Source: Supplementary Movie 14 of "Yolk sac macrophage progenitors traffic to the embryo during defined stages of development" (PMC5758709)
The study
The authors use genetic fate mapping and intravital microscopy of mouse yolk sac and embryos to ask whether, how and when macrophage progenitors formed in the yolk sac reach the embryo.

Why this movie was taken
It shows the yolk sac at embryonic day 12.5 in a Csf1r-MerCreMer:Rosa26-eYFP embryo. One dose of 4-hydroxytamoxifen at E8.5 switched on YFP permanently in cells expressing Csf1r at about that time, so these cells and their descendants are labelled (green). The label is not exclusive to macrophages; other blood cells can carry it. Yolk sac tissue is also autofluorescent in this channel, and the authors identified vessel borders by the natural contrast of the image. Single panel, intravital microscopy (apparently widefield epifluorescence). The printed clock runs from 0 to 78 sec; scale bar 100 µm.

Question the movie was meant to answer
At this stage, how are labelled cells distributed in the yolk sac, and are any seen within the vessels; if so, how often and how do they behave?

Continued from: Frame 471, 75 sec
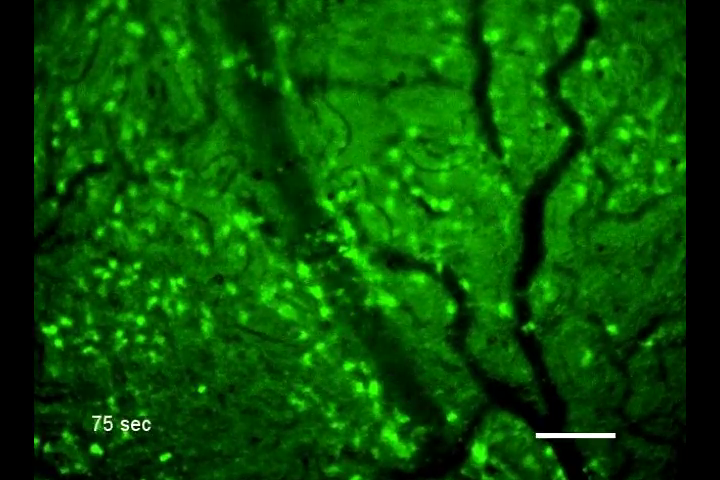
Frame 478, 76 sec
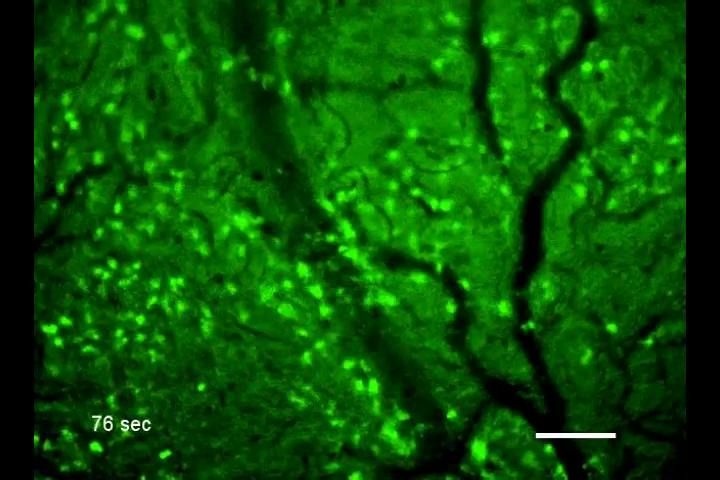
The yolk sac shows no further labelled-cell transit in this second. After three passages through the broad vessel, at 36–38, 44–48 and 65–66 seconds, this fits intermittent labelled traffic rather than a steady stream, although one second adds little to any rate and a fast cell could still be missed. No labelled cell is seen in the sharply defined vessels. The YFP cells beside the broad vessel, in the ring-like cluster and against the finer branches keep their places, as resident or firmly attached cells should.

The broad vessel's dark interior becomes paler and more broken along both stretches, while adjacent labelled cells hold still. Unevenly packed red cells probably cause most of this, as in earlier cycles, although texture sharpens across the solid tissue late in the interval, so part of the change is probably image refresh. The shading alone still gives no direction; that comes from the labelled cells, which all ran from the lower to the upper stretch.

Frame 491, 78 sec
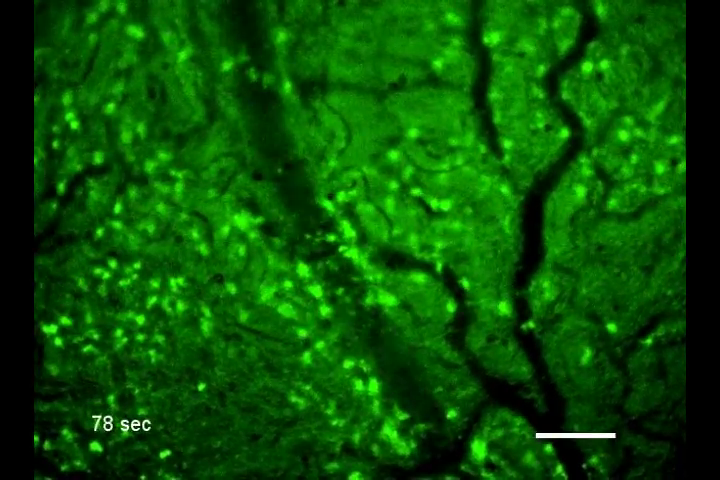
The yolk sac ends the record much as it began, with its labelled cells anchored and blood still moving in the broad vessel. Its dark interior fills into a more continuous column and varies again while the cells beside it stay in place, and no YFP cell is followed through any lumen in the last two seconds. The small dark marks between the two sharply defined vessels, above their junction, look distinct again. They lie at places where dim patches have been present throughout, and they do not advance, so they are probably fixed features of the tissue rather than newly arrested red cells.

Over 78 seconds, then, this E12.5 membrane keeps abundant labelled cells anchored among and beside its vessels, while its broad vessel carries three labelled cells in one direction at roughly 200–450 µm per second, one of them after a brief near arrest at the wall. Labelled traffic is therefore real but sparse, and probably undercounted because dim cells could be lost in the blurred lumen. Inherited YFP cannot show whether these cells were macrophages or where they were heading.

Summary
The E12.5 yolk sac carries blood through broad vessels and fine capillaries within a membrane that holds many descendants of cells expressing Csf1r around E8.5. These YFP-labelled cells keep their neighbours from 0 to 78 seconds, so most are probably tissue-resident or firmly attached; slow crawling could escape so short a record. Three labelled cells travel through the broad, blurred vessel, all from the lower toward the upper stretch. The first passes at 36–38 seconds at about 230 µm per second. The second enters at 44, nearly stops at the lumen's edge for about a second and a half, then leaves at about 200 µm per second by 48.5. The third crosses about 500 µm at 65–66 seconds, near 450 µm per second. In the capillary between the broad vessel and the junction of the sharply defined vessels, three unlabelled dark cells, probably red cells, creep in single file at about 3–15 µm per second and leave toward that junction, one at about 18 seconds and two at 51–52. Other dark marks never move, so not every spot is a blood cell.

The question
The movie answers it for this field. Distribution is clear in every frame: labelled cells are abundant but uneven, dense in the membrane to one side of the broad vessel and along its course, sparser among many fine branches, with some touching vessel borders. Labelled cells within vessels are few: three followed through the broad vessel in 78 seconds, or about two per minute, and none seen travelling in the sharply defined vessels. Two flow past without stopping and one slows almost to a halt before release, as in temporary adhesion or rolling. Dim or out-of-focus cells could add to the count. Direction within this vessel is known, but whether it leads to or from the embryo is not. Macrophage identity is not shown either: yolk sac erythro-myeloid progenitors also give rise to red cells that circulate by this age [PMC5220011].

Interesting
First, YFP cells line the broad vessel and cluster on one side of it. This could reflect a perivascular niche, local proliferation or simply tissue depth. The pattern is clear, the cause uncertain; three-dimensional imaging with endothelial, F4/80 and proliferation markers would test it.

Second, one circulating labelled cell pauses at 45–46 seconds beside a dense group of anchored labelled cells and then rejoins the flow. It may be sampling the endothelium, or merely caught in slow blood near the wall. The pause is clear, adhesion only probable; faster imaging with an endothelial marker and blocking of adhesion molecules would separate these.

Third, the capillary's dark cells move tens of times more slowly than cells in the broad vessel, and two of them slow together at about 22–35 seconds before speeding up. A narrow segment, stiff primitive erythroblasts or weak local perfusion could explain it. Confidence is good for the movement, moderate for red-cell identity; labelled red cells, a plasma dye and vessel diameters would test it.

